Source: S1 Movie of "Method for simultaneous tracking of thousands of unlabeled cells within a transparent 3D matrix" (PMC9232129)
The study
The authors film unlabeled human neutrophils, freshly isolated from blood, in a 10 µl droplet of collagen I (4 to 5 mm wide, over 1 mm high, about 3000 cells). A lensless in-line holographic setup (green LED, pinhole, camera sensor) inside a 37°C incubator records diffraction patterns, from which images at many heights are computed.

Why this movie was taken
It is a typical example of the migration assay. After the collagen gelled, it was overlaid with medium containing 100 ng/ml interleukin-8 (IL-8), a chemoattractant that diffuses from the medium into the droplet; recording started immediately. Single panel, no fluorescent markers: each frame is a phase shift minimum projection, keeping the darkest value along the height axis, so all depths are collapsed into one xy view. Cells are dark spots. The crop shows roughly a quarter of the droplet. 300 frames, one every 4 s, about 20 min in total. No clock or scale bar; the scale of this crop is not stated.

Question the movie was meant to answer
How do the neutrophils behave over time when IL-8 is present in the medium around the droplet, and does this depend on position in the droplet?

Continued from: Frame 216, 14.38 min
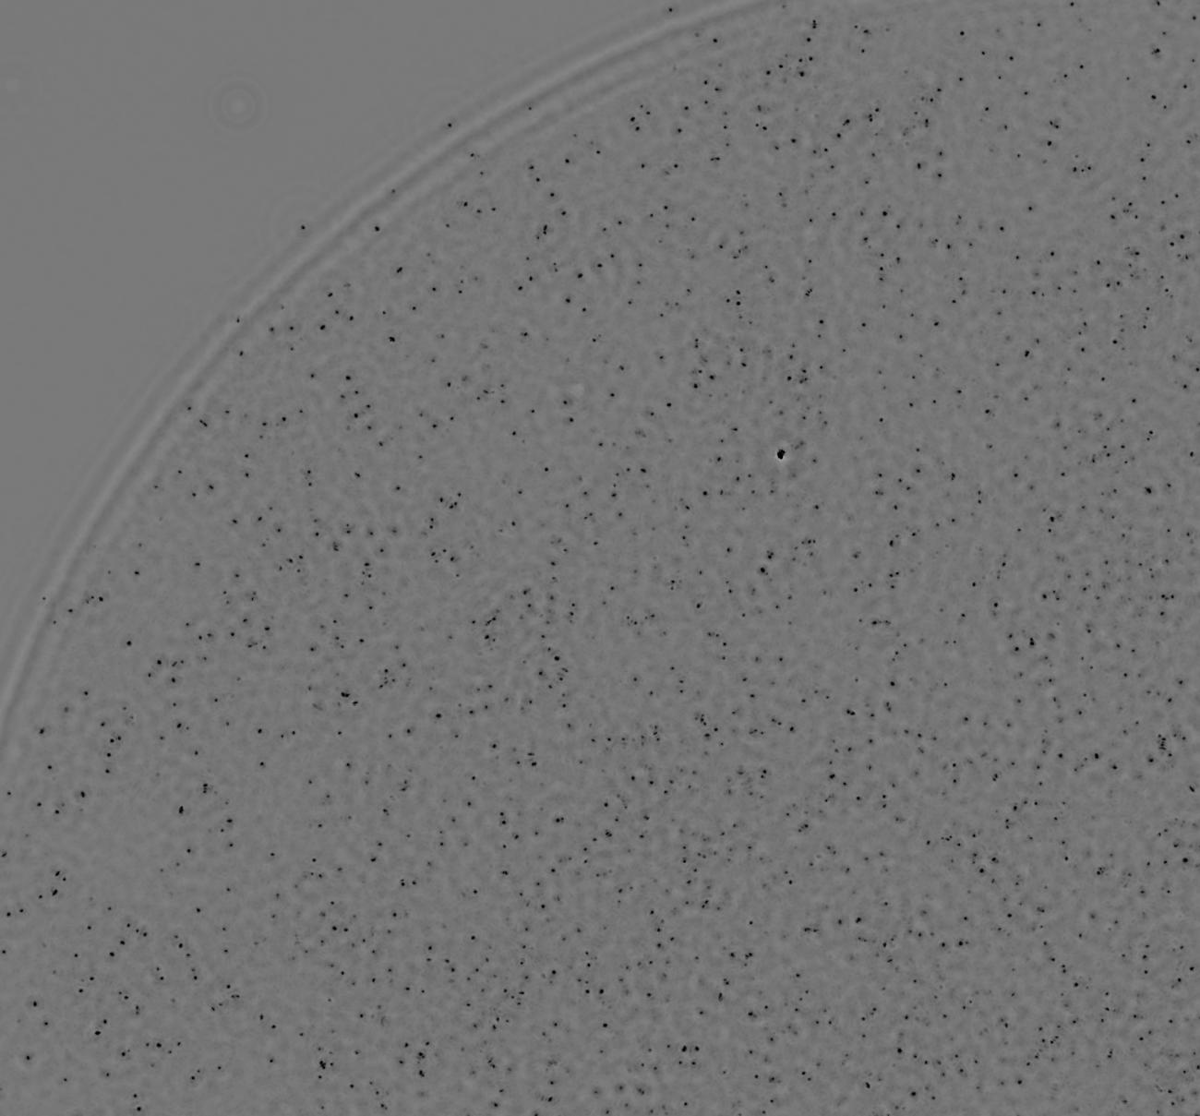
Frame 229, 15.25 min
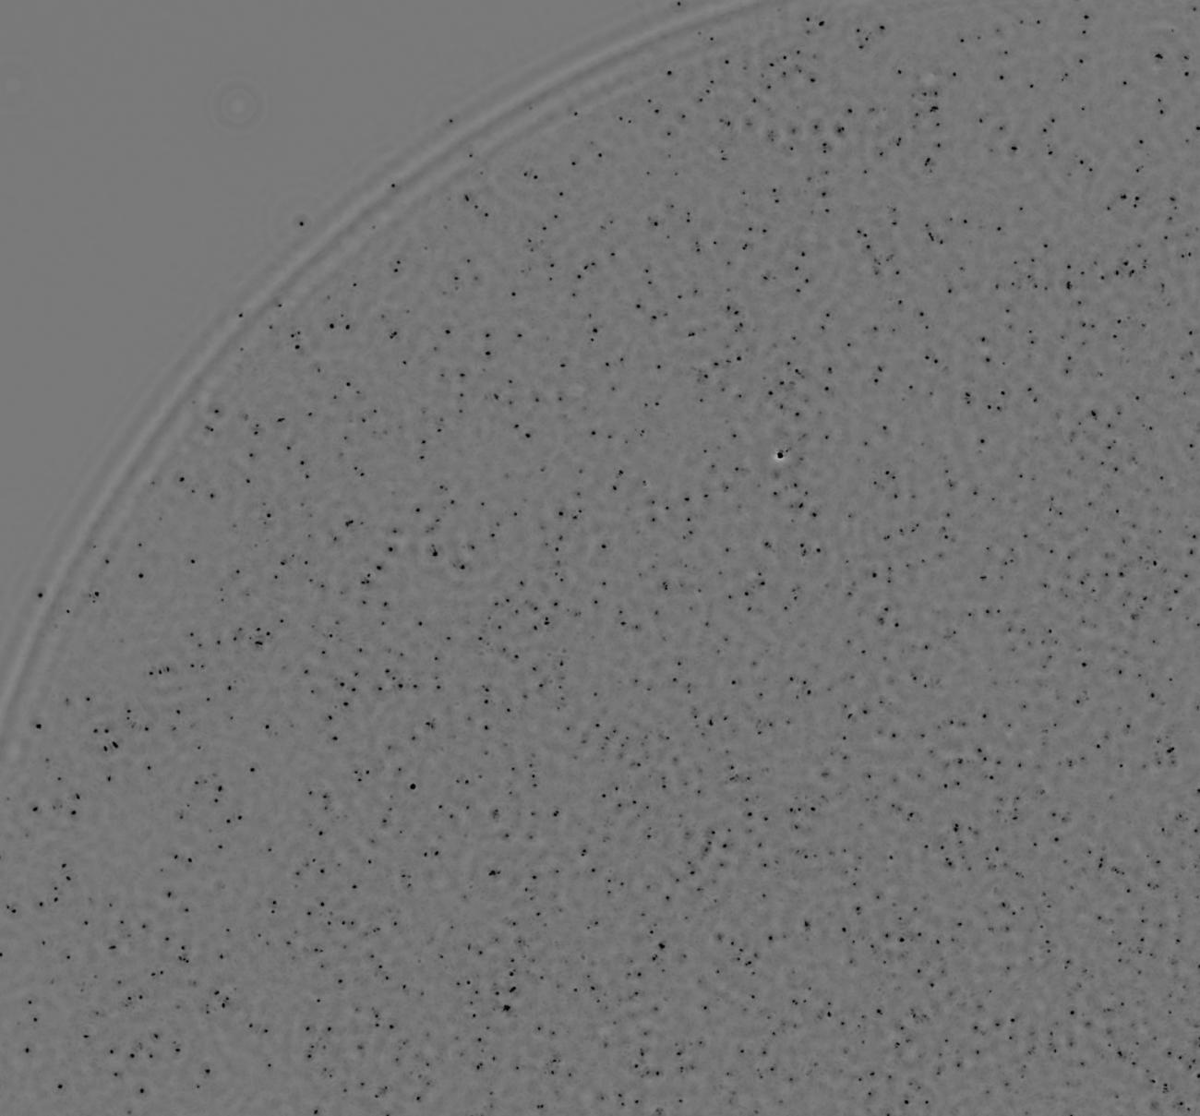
The neutrophils keep crawling at full speed, but their shared direction is weakening. About 65% of movers in the belt 0.3 to 1.3 mm inside the rim now head outward, down from about 80% in the first minutes, with speed unchanged near 15 to 20 µm per minute. Motility and guidance thus part company, as expected if IL-8 fills the gel and its gradient flattens, or if receptors desensitise; the movie cannot tell these apart.

At the surface, the leading cell behind the lower arc moves about 10 µm further across the rim, and two or three on the middle and upper arc each gain a little ground toward the medium, while the rim and the bright-edged particle stay fixed. Others mainly slide along the edge or hardly move. Some lead cells lie beyond the visible rim, but projection cannot show whether they have left the collagen or are following its edge or the chamber floor.

The loose patch in the lower interior persists at about twice the local density with shifting members. Tracked cells around it do not converge on it strongly, so it is a lingering crowd rather than a clear swarm.

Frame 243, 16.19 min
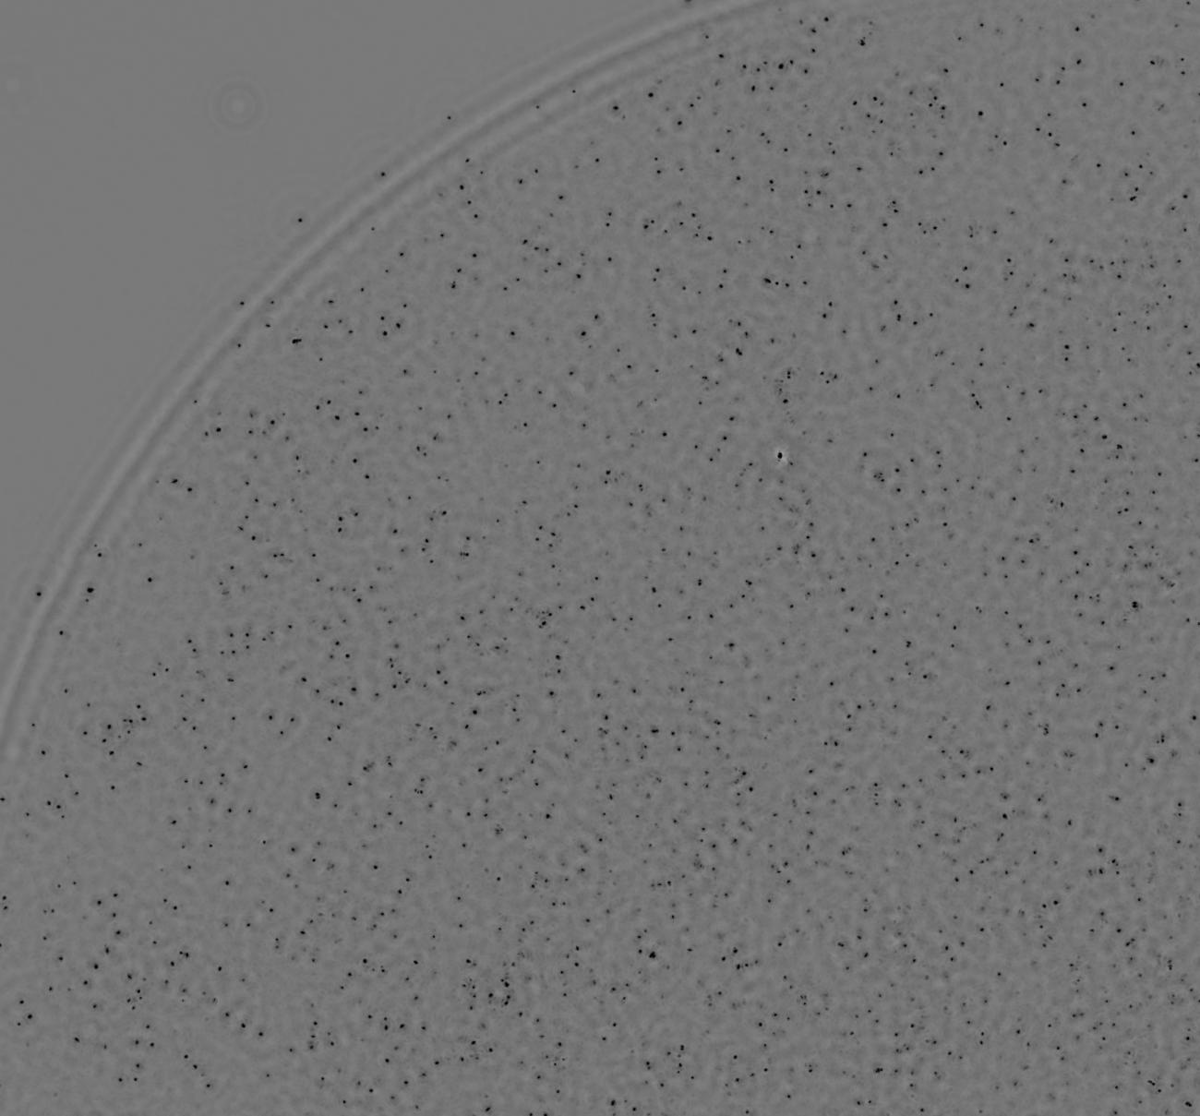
The neutrophils crossing the gel surface keep moving outward, but three of those already beyond the visible rim have nearly stopped. On the upper-middle arc, one cell crosses steadily toward the medium and another climbs partly along and partly across the rim. By contrast, three outermost cells, spaced along the arc, barely shift. Once a cell emerges into well-mixed chemoattractant, it probably loses the gradient that biased its leading edge, and may also lose fibres to grip. These cells could instead be stuck to the chamber floor or paused, so the cause stays open.

Inside the gel almost every cell still crawls at 15 to 20 µm per minute. The outward preference persists but is reduced, with about 61 to 66% of movers in the belt 0.3 to 1.3 mm inside the rim, and about 61% at the edge, heading out. Behind the lower arc, more edge cells gain ground than lose it.

The loose patch in the lower interior remains about twice as dense as its surroundings, its spots rearranging throughout. It neither tightens nor visibly draws in neighbours, so it does not behave like a growing swarm. No dense rim band or depleted zone has formed.

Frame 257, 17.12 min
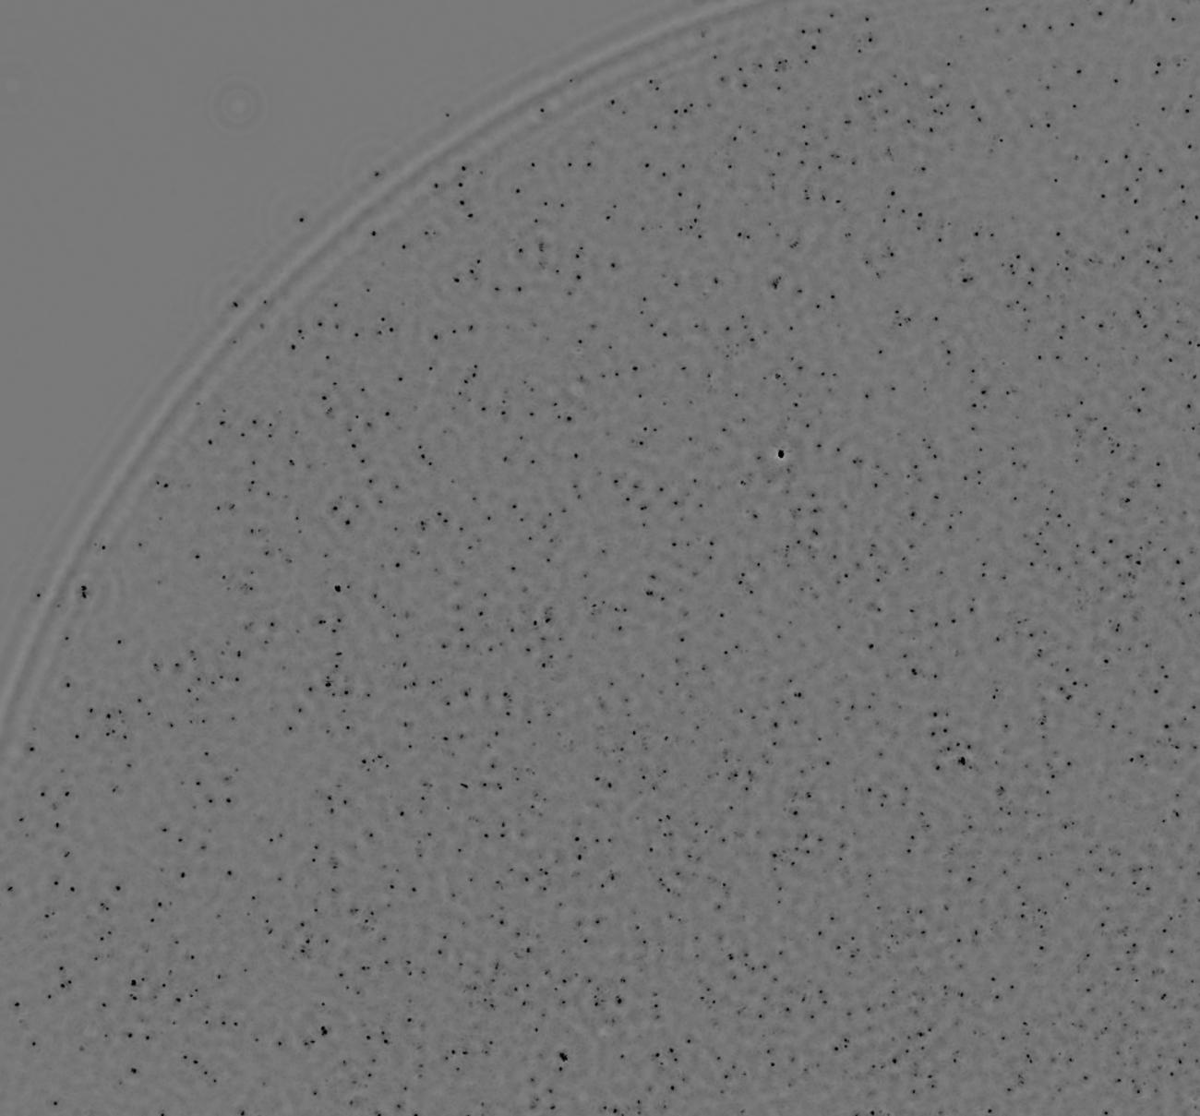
The neutrophils crossing the gel surface keep moving outward, while the three outermost stay nearly parked. On the upper arc one cell steps clearly across the rim, and two farther down the arc each gain a little ground toward the medium. The three outermost cells again scarcely move, which makes a momentary pause less likely and fits loss of the IL-8 gradient or of fibres to grip, though adhesion to the chamber floor remains possible. Cells beyond the rim now move at less than half the speed of those inside.

Within the gel, nearly all cells still crawl, and about two thirds of movers in the belt 0.3 to 1.3 mm inside the rim head outward. Near the centre directions are even. The outward drift is slower than early in the recording, but it has not stopped. No dense band or depleted zone has formed.

Deeper in, small groups form and dissolve around the bright-edged particle. A neutrophil moves only about 4 µm in 12 seconds, so spots that merge and part that fast are probably near neighbours or overlapping diffraction patterns. The loose patch in the lower interior has thinned slightly but still stands out.

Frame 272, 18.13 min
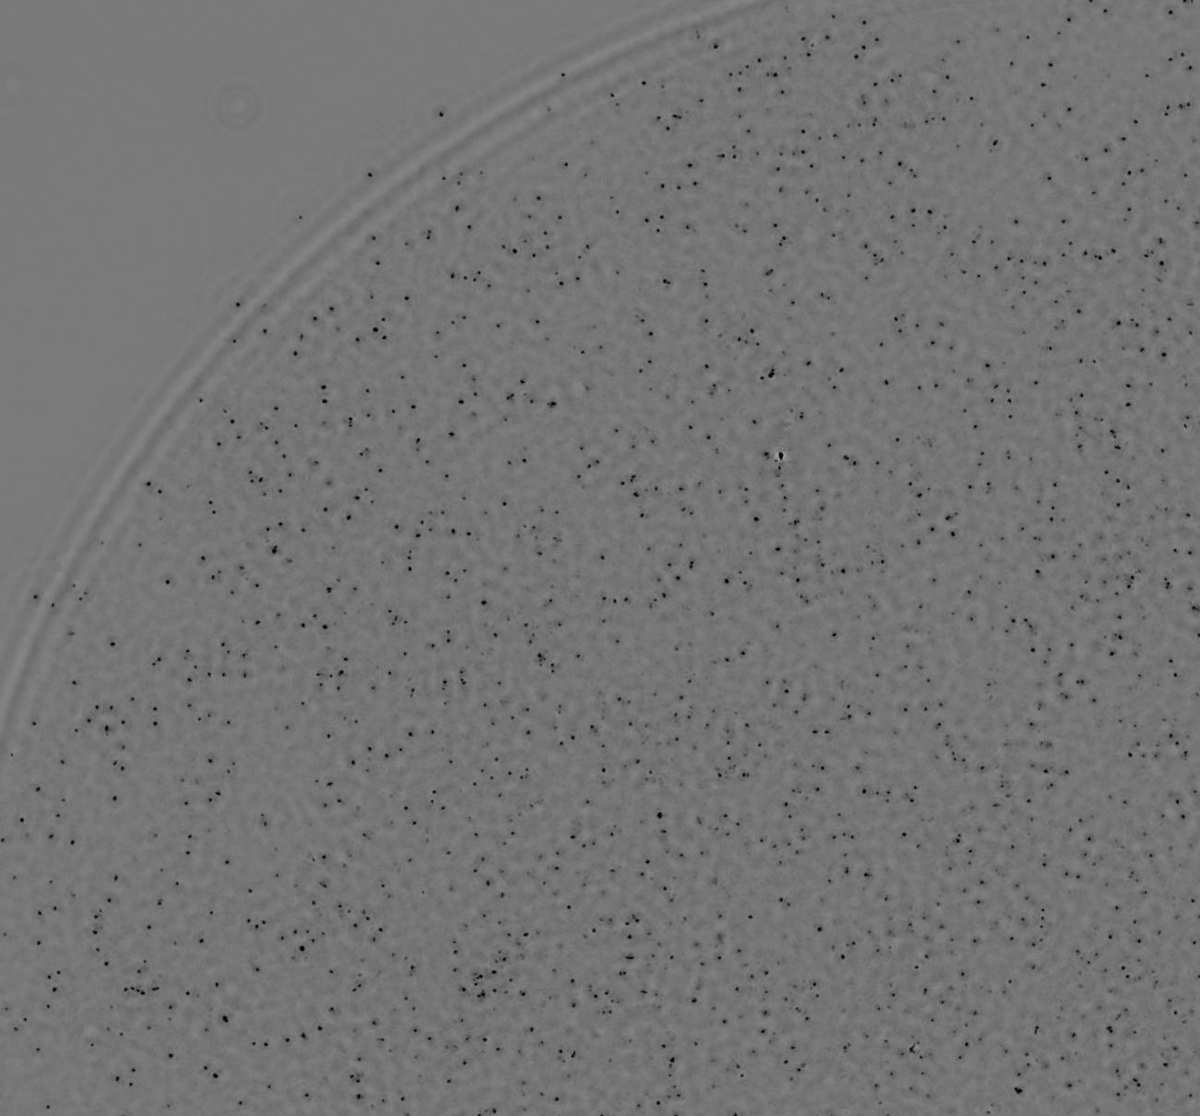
The neutrophils outside or crossing the visible rim still advance in places, while the gel's edge zone behind them has lost its net direction. On the upper arc, the crossing cell gains ground again, and two cells already outside it each shift by roughly a cell length. Farther down, the outermost cells stay nearly parked. Passing the projected rim does not by itself stop a cell: some may still be following collagen or gripping the chamber floor, while parked cells may have lost the gradient or their traction.

Of the cells within about 0.15 mm of the rim, as many now move inward as outward, although their speed is little changed. Farther in, 61 to 65% still head outward. This inward retreat of the bias fits IL-8 equalising first near the surface, with receptor desensitisation as an alternative. In microfluidic mazes IL-8 likewise elicits exploratory, weakly directional migration (PMC5789854).

The dark-cored group below the particle dissolves without recruiting. The lower-interior patch is again denser than its surroundings by the end, its members rearranging rather than piling up, so it remains a lingering crowd or overlap in depth rather than a swarm.

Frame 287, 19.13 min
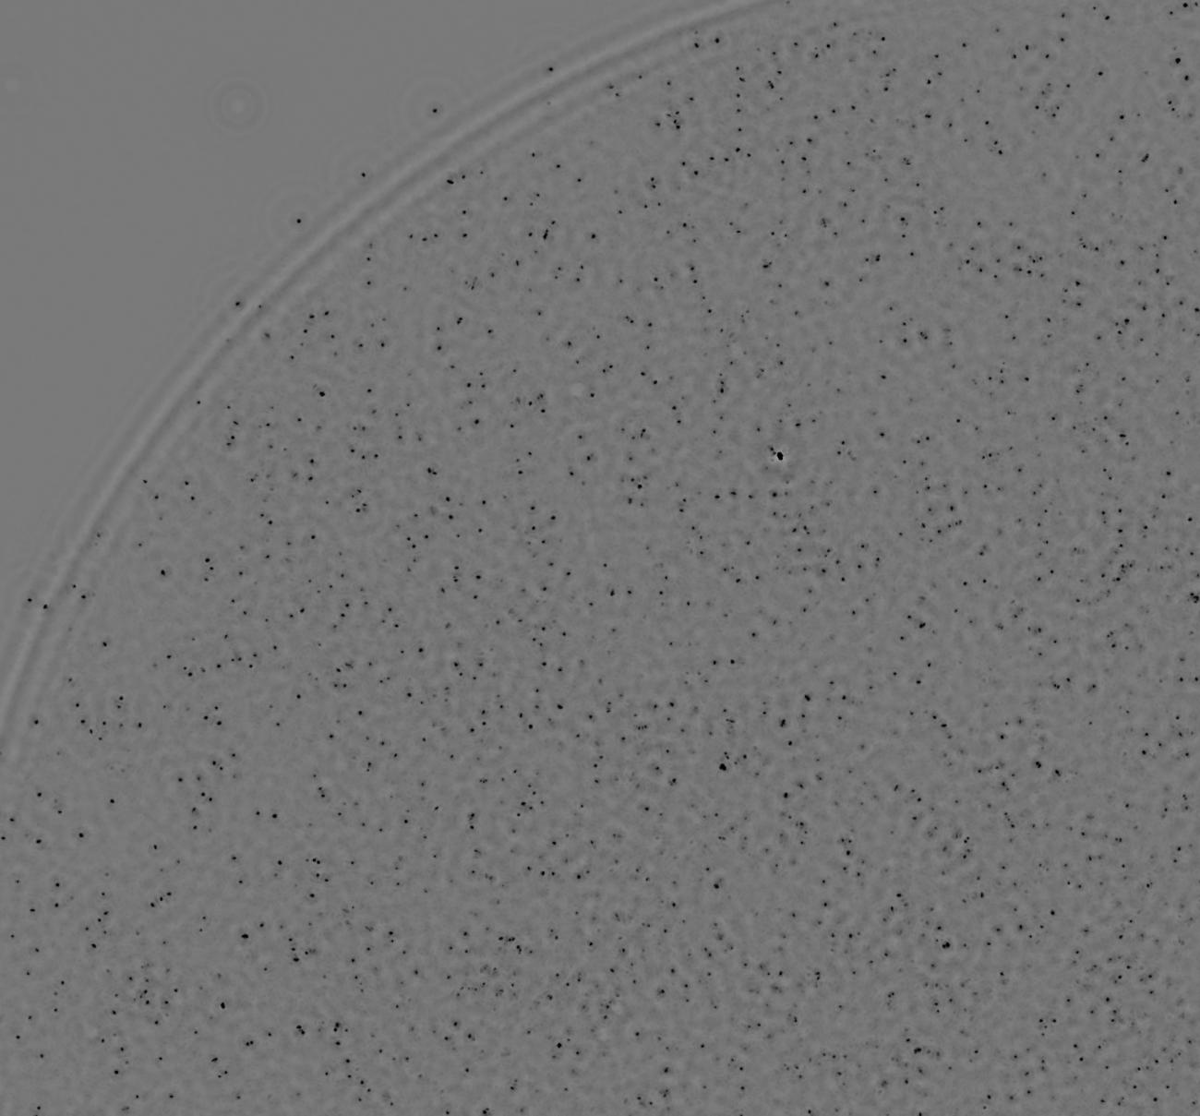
A few leading neutrophils keep moving outward beyond the gel surface, while cells just behind them no longer share a direction. The crossing cell on the upper arc makes the longest step, about 25 µm and partly along the rim, and two cells outside it each gain about 10 µm. Behind the lower arc, the leading pair also advances. Two outermost cells between these stretches barely move, so position beyond the rim alone does not set motility; grip or uneven polarisation probably does too.

Within about 0.15 mm of the rim, slightly fewer than half the movers go outward, so the visible leaders are not typical of the edge. The remaining bias lies farther in, where 62 to 66% of movers 0.3 to 1.3 mm inside the gel still head out at normal speed. A flattening IL-8 gradient near the surface would explain this, though it was not measured. Slow outward supply has left the outer 0.3 mm of gel, with the rim, about a quarter to a third fuller than early on, without a sharp band.

In the lower interior, the loose patch persists while its dark cores come and go within seconds, too fast for crawling cells to gather. Overlapping diffraction patterns are more likely than a swarm.

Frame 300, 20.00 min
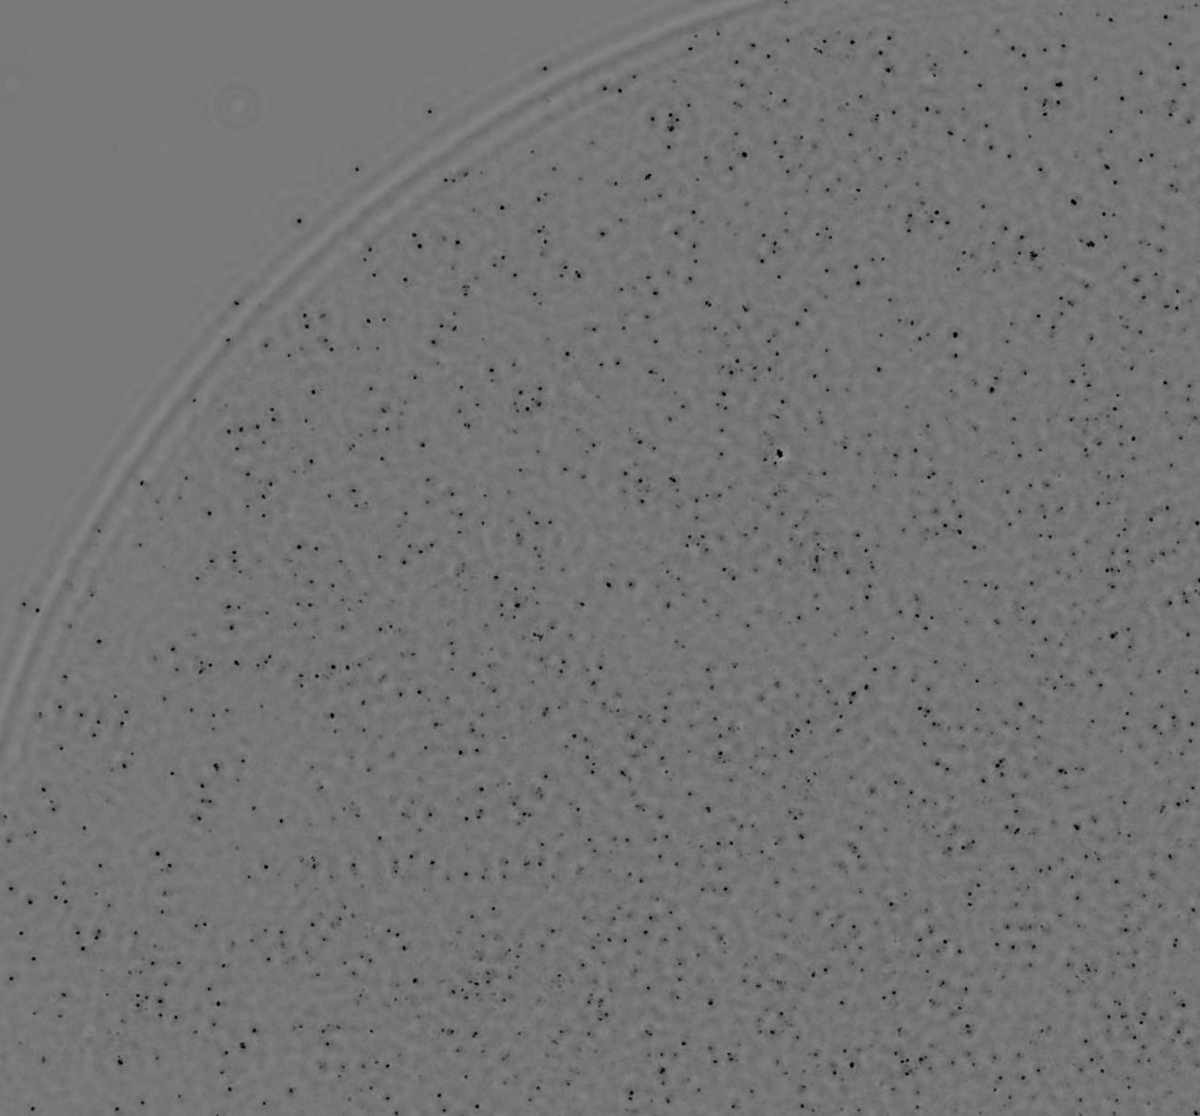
The neutrophils end the recording as they have been for over ten minutes, nearly all crawling, but with only a modest outward preference left. About 69% of movers in the middle of the field head outward, 59% in the belt nearer the rim and 55% at the edge, while central cells show none. Net speed is still 15 to 20 µm per minute, so activation persists as guidance fades. IL-8 has probably spread through most of the gel by now, which would flatten the gradient, though no IL-8-free control or direct reading of IL-8 is available.

At the surface, one of the crossing cells on the upper arc advances clearly toward the medium, about 15 µm, and those beside it make smaller gains, partly along the rim. The leading pair on the lower arc also advances. Two outermost cells between these stretches stay parked. Some seven neutrophils now lie beyond the rim's bright line, where there were none at the start.

The outer gel is somewhat fuller than at the start, without a sharp band. The loose patch in the lower interior is still present but no larger than several minutes ago, so it shows no swarm-like growth.

